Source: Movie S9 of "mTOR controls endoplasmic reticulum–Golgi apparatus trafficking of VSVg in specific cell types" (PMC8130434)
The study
The authors use the RUSH (retention using selective hooks) assay to follow a model secretory cargo, VSVg, in living cells, and test whether mTOR inhibition or loss of TSC1 alters its transport between the endoplasmic reticulum (ER) and Golgi apparatus.

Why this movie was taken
It is the control for TSC1 knockdown. Human dermal fibroblasts were transduced with the control lentiviral vector pLKO.1-TRC, then electroporated with Str-Ii_VSVGwt-SBP-EGFP. The single grey channel is VSVg-EGFP, held by a streptavidin-tagged ER anchor until biotin, added at 0 min, breaks the link. No separate organelle marker is shown. Single panel; spinning-disc maximum projections at 37 °C, one frame every 2 min, printed clock 0 to 88 min. No scale bar is visible in the frames shown.

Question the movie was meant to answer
How does the distribution and brightness of VSVg-EGFP in a control fibroblast change, if at all, after biotin is added, and with what timing?

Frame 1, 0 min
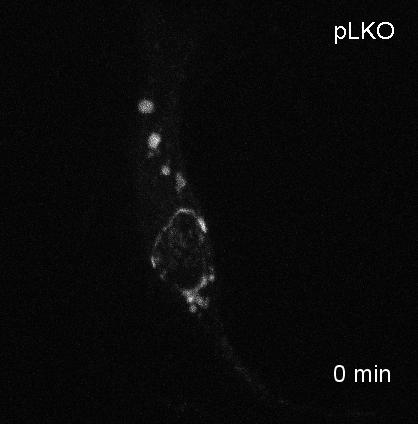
A human dermal fibroblast, carrying only the control vector, is holding a membrane cargo at the start of the secretory pathway. VSVg-EGFP is made in the ER, where its SBP tag binds streptavidin on the invariant-chain (Ii) hook, which stays in that compartment. Biotin occupies the streptavidin and frees the cargo together. In other cells, freed VSVg then gathers at ER exit sites, leaves in COPII-dependent carriers, reaches the Golgi within roughly 10 to 20 minutes and later moves on to the plasma membrane. The movie tests how this route runs with TSC1 intact, as the baseline for knockdown.

At 0 min the cargo looks mostly retained. VSVg-EGFP outlines the nucleus as a thin rim, as expected for the nuclear envelope, which is continuous with the ER, and only a faint haze fills the elongated cell body and its trailing process. The retention pattern is not a uniform network, though: cargo is also concentrated in patches on the rim, in a lumpy cluster at one nuclear pole and in several rounded bodies strung along the cell axis. These are probably swollen or stacked ER domains packed with hook and cargo, but without an organelle marker, leaked cargo in Golgi or lysosomes remains possible. Their response to biotin should help to decide.

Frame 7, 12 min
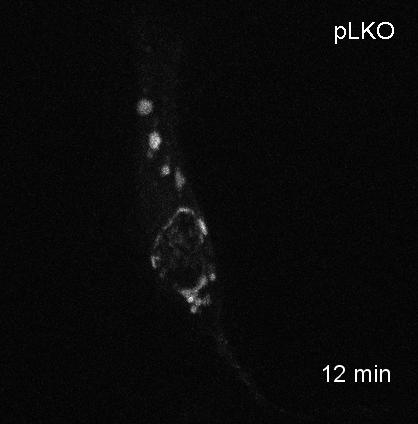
Twelve minutes after biotin, this fibroblast has not visibly moved its VSVg-EGFP out of the starting compartments. The nuclear-envelope rim, its bright patches, the lumpy cluster at the nuclear pole and the rounded bodies along the cell axis all keep their places and roughly their brightness. No scattered puncta suggesting loaded ER exit sites stand out, and no Golgi-like ribbon is filling beside the nucleus. Only the body closest to the nucleus reshapes, stretching slightly along the cell axis, which looks like slow remodelling or drift of an organelle rather than export.

In other RUSH experiments, biotin enters cells and frees cargo within minutes, so a delay here probably reflects slow exit, for example cargo trapped in dense ER domains or still folding, or incomplete release. A small exported fraction could also be hidden in the faint haze or the polar cluster. The stability of the rounded bodies fits packed ER domains, but fits lysosomes holding leaked cargo equally well, so their identity stays open.

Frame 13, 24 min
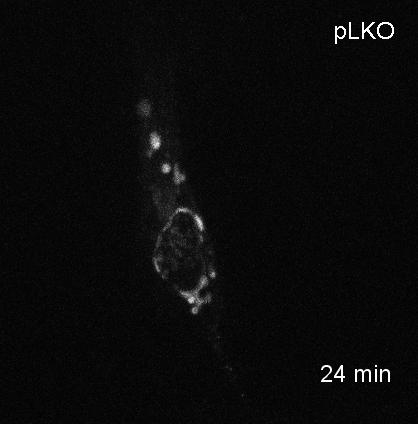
The fibroblast is probably now beginning to deliver freed VSVg-EGFP toward the Golgi. A diffuse patch of cargo, barely discernible at about 20 min, builds by 24 min beside the nucleus, on the side facing the rounded bodies. This is a plausible place for a Golgi and a late but reasonable time for first arrival, although the patch is still too faint and blurred to show a ribbon, so local ER enrichment remains possible.

The rounded body farthest from the nucleus becomes irregular around 18–20 min, then has lost about half its signal by 24 min. The other bodies, nuclear rim and polar cluster persist and the cell's total signal holds, so general bleaching is an unlikely cause. One explanation is that biotin breaks streptavidin–cargo crosslinks and unpacks a dense ER domain. That favours ER over lysosomes for this body only weakly, since it could also have left the imaged depth.

The trailing process also changes: it dims while straightening and swinging sideways. Its loss of cargo may therefore be partly a slow retraction of the cell's tail, not only emptying of peripheral ER. Most cargo has not yet left.

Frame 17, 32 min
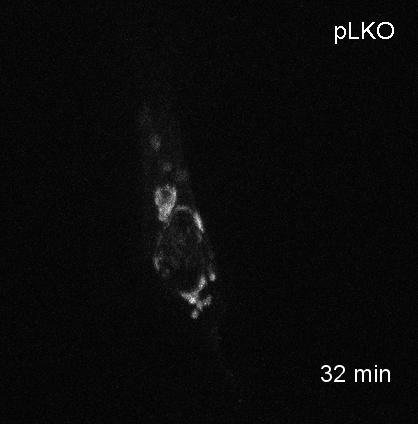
The fibroblast is now moving VSVg-EGFP from the ER into its Golgi in bulk. The faint patch of 24 min fills steadily and by 30–32 min has become a sharp, cup-shaped structure with a dimmer centre, abutting the nucleus and among the brightest in the cell. That form and position fit a juxtanuclear Golgi ribbon, perhaps curved around the centrosome, and argue against local ER enrichment.

The rounded bodies empty over the same minutes. They fade where they sit, mostly after 26 min, and are dim remnants by 32 min, while the nuclear rim also thins. Cargo therefore probably diffuses out through connected ER to exit sites, in carriers too small or fast to resolve at 2 min intervals. This now makes packed ER domains much likelier than lysosomes for these bodies, and focus drift a poor explanation. The bright rim patch and the polar cluster persist, so release is uneven: their cargo may be more tightly crosslinked, or the cluster may be a different compartment.

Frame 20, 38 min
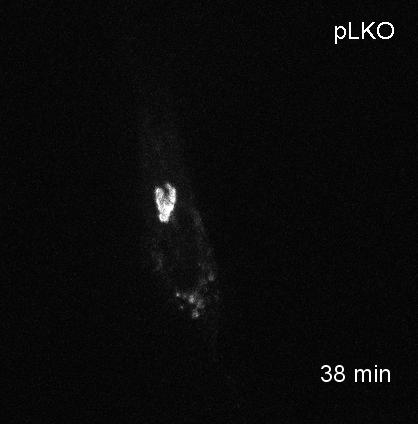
The fibroblast is emptying its packed ER and nuclear envelope of VSVg-EGFP into the Golgi, but the ER is not yet clear. Signal outside the Golgi has fallen by roughly 40% since 24 min, while a diffuse haze and the polar cluster still hold cargo. Between 32 and 38 min the cup-shaped ribbon brightens steeply while keeping its place, so cargo is filling existing cisternae, and entry outpaces exit. No post-Golgi carriers or cell-surface outline are visible yet, though cargo thinly spread over the plasma membrane could be missed.

The last rounded bodies disappear, and the bright nuclear-envelope patch fades in place, mostly by 36 min. That patch therefore held releasable cargo that left late, probably because crosslinks there took longer to loosen or because the route to exit sites was longer.

The polar cluster also dims, its connecting strands fading first to leave separate puncta, with a few small ones appearing at its edge at 36–38 min. The strands behave like draining ER; the puncta could be ER exit sites or ER–Golgi intermediates still handling cargo, residual dense ER, or lysosomes.

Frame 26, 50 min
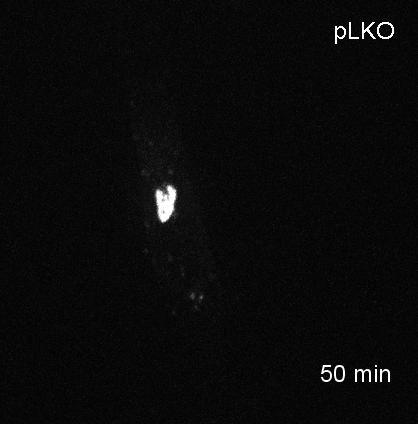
The fibroblast has finished clearing most visible VSVg-EGFP from its ER and has probably begun sending it on from the Golgi. The nuclear-envelope rim fades through 44 min and is practically gone by 46–50 min, and signal outside the Golgi levels off by 48–50 min. The Golgi brightens in the same place, but its bright area stops growing at 44–46 min and is slightly smaller by 48–50 min. Filling has therefore probably reached a plateau or turned to slight net loss, although nearly half of that area is saturated and could hide further gain. The apparent closing of the cup need not be a change in ribbon shape.

From 46 min, faint separate puncta appear between the Golgi and the far nuclear pole, and by 50 min also in the cell body on the Golgi's other side. Their positions differ from frame to frame, as expected for mobile carriers. Their appearance after ER emptying and Golgi loading favours post-Golgi carriers over late ER–Golgi intermediates, but no budding or fusion is resolved, and no surface outline is visible.

The polar cluster shrinks to two or three dim puncta. This loss suggests that much of its cargo was releasable, making lysosomal storage less likely for most of it. The trailing process has meanwhile thinned to a faint thread.

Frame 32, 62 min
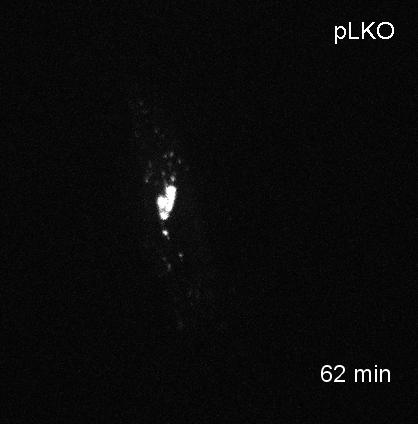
The fibroblast is now exporting VSVg-EGFP from its Golgi, and loss probably outpaces arrival. From 52 min cargo puncta multiply on both sides of the Golgi, along the cell axis and at changing positions. At 54 min a bright punctum lies just off the Golgi tip facing the far nuclear pole; an equally bright one lies well beyond it at 56 min and farther still at 58 min, then is no longer seen. A second departure follows: the same tip draws out into a beaded point at 58 min, a bright punctum lies just beyond it at 60 min, and by 62 min one sits farther away with a short tail. If each series follows one object, they fit large tubular-vesicular post-Golgi carriers, probably pulled along microtubules, although detached Golgi fragments are possible.

Meanwhile the Golgi's bright area shrinks and splits into lobes as dim gaps reopen. With the ER drained, this suggests net emptying, though ribbon remodelling could contribute. The last polar puncta fade by 60–62 min, further weakening lysosomal storage.

The faintly outlined cell also becomes shorter toward both ends, probably retracting, although thinning cargo at its tips would look similar. No fusion or clear surface outline is visible, so delivery to the plasma membrane remains inferred.

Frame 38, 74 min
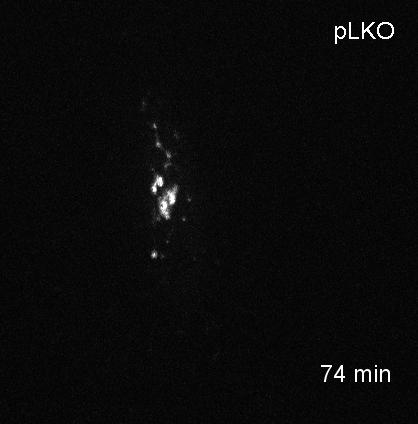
The fibroblast is now in net export of VSVg-EGFP from its Golgi, whose structure also loosens. The main body drops out of saturation, most clearly at 72–74 min, and dim gaps separate its lobes. Bleaching could add to this, but it cannot explain why signal outside the main Golgi rises by about 40% between 62 and 66 min, as puncta increase and reach far along the cell axis in both directions. They become sparser by 74 min.

On the side away from the nucleus, the Golgi extends beads at 64 min, and a large lump separates by 68 min. It resolves into two pieces at 70 min, which stay nearby and seem bridged at 74 min. That fits a Golgi fragment or dim-linked ribbon piece better than a departing carrier. Beyond it, puncta line up along thin strands at 72–74 min, suggesting a tubule or carriers sharing a microtubule track.

The large punctum released earlier advances until about 64 min, then drifts slowly beside the nucleus and persists. It may be a stalled carrier, Golgi fragment or endosome.

The faint cell outline keeps shortening at both ends while its width changes little, so the cell is probably contracting as it exports. No fusion or surface outline is visible.

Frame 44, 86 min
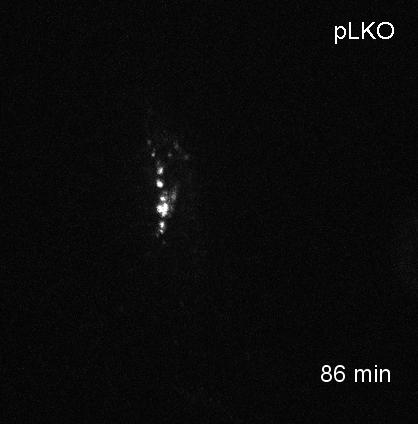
The fibroblast keeps draining VSVg-EGFP from its Golgi, while the remaining cargo gathers into separate compact bodies. The lobe nearest the puncta that flank the Golgi draws out into a finger by 80 min, then dims sharply by 82 min as puncta multiply on that side. This fits discharge through tubules and carriers, although ribbon remodelling or retraction of cargo into the main body could contribute.

The detached lump becomes a round body with an arm by 80 min, and beaded puncta run from near it far along the cell at 82 min. It therefore behaves like a Golgi piece that can export, rather than a departing carrier. By 84–86 min, bright bodies line the cell axis and distant puncta grow sparse.

Beside the nucleus, the large punctum reverses: from 78 to 84 min a body of similar brightness lies closer to the Golgi in each frame, ending at its edge. One object returning, which dynein could drive, is likelier than swapping between neighbours. It fits a Golgi fragment or endosome better than a carrier bound for the surface.

The visible cell body has shortened further, so the crowding of cargo near the Golgi may partly reflect retraction of the cell's ends. Surface delivery remains unseen.

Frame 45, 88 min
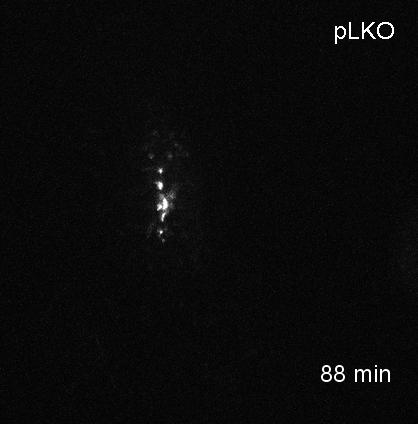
The fibroblast ends the movie still remodelling and probably draining its Golgi. In two minutes the compact main body opens into an elongated lobe and a smaller side lobe, while the neighbouring lobe on one side dims or joins it. On the opposite side, a short curved piece now lies just off the main body, and the nearer of two flanking bodies is gone from its place. That body may have moved Golgi-ward, or the Golgi may have extruded a new tubule as the body left; 2 min intervals cannot decide. Distant puncta remain few and faint, so no fresh burst of carriers is evident.

Overall, this control cell shows first Golgi arrival at about 20–24 min, bulk transfer by 32 min, a nearly cleared ER by 46–50 min, then Golgi loss. Its visible outline also became much shorter, probably because the cell retracted both ends. The late dimming fits cargo spreading thinly over the plasma membrane, but bleaching, degradation or a change in cell depth during retraction could contribute, and surface arrival was never seen.

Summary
The fibroblast holds VSVg-EGFP in the ER through a streptavidin hook; biotin frees it to travel through the Golgi. At 0 min the cargo lies in the nuclear envelope, a cluster at one nuclear pole and rounded bodies that are probably packed ER domains. Little moves by 12 min. The rounded body farthest from the nucleus loses about half its cargo by 24 min, when a faint patch forms beside the nucleus. By 32 min this patch is a sharp, Golgi-like cup. The remaining rounded bodies empty by 38 min and the nuclear rim by 46–50 min, while the Golgi fills until the display saturates; its bright area stops growing at 44–46 min. Mobile puncta, probably post-Golgi carriers, appear from 46 min and multiply from 52 min. The Golgi signal then contracts and visibly dims by 72–74 min, with cargo lining up along strands. One large punctum leaves the Golgi, lingers beside the nucleus and probably returns after 78 min. By 88 min, a smaller Golgi remnant and compact bodies remain along the cell axis. The trailing process thins and the visible cell body shortens, probably by retraction. Delivery to the plasma membrane is inferred, not seen.

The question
The movie answers this partly. For ER-to-Golgi transport the sequence is clear: cargo is ER-like at 0–12 min, first gathers beside the nucleus at about 20–24 min, is concentrated there by 32 min, and has nearly left the ER by 46–50 min. Local brightness rises steeply in the Golgi-like structure and falls in the ER, while the cell's total signal stays steady to about 30 min, so cargo is redistributed rather than bleached. The 0, 24, 32 and 50 min frames show this. The 62, 74 and 88 min frames show later loss and scattered puncta. Saturation hides the true peak, probably reached near 44–50 min, and bleaching, degradation or cell retraction could contribute to the late dimming. Compartments are identified without markers. One control cell cannot show whether TSC1 loss changes the timing, and cells vary: in another movie of this study, labelled untreated, a Golgi-like structure fills by about 14 min.

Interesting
1. Cargo-rich bodies empty in place and at different times: the farthest first, the nuclear rim and polar cluster last. Hook and cargo may crosslink ER into dense domains that loosen unevenly. Another cell of this study starts with similar bodies, which spread and fade after biotin; this makes packed ER likelier than lysosomes. I am fairly confident of the order, less of the cause. ER and lysosome markers, electron microscopy and FRAP, with varied hook levels, would test it.

2. About 20 min pass before Golgi filling is visible, then bulk transfer is quick. Release from crosslinks, folding or exit-site loading could set the lag. I am moderately sure of the lag, since small early export could be missed. Imaging Sec31 and a Golgi marker at seconds-scale intervals, with varied biotin dose, would separate these steps.

3. During export, the compact cargo-filled Golgi gives way to lobes and bodies along the cell axis, while the cell itself seems to shorten. Export might remodel the ribbon, cargo might leave only parts of an intact one, or a retracting, perhaps stressed, cell might reshape it. I am unsure which. GM130 and TGN46 markers with a membrane dye, and nocodazole or a 20 °C block, would help.

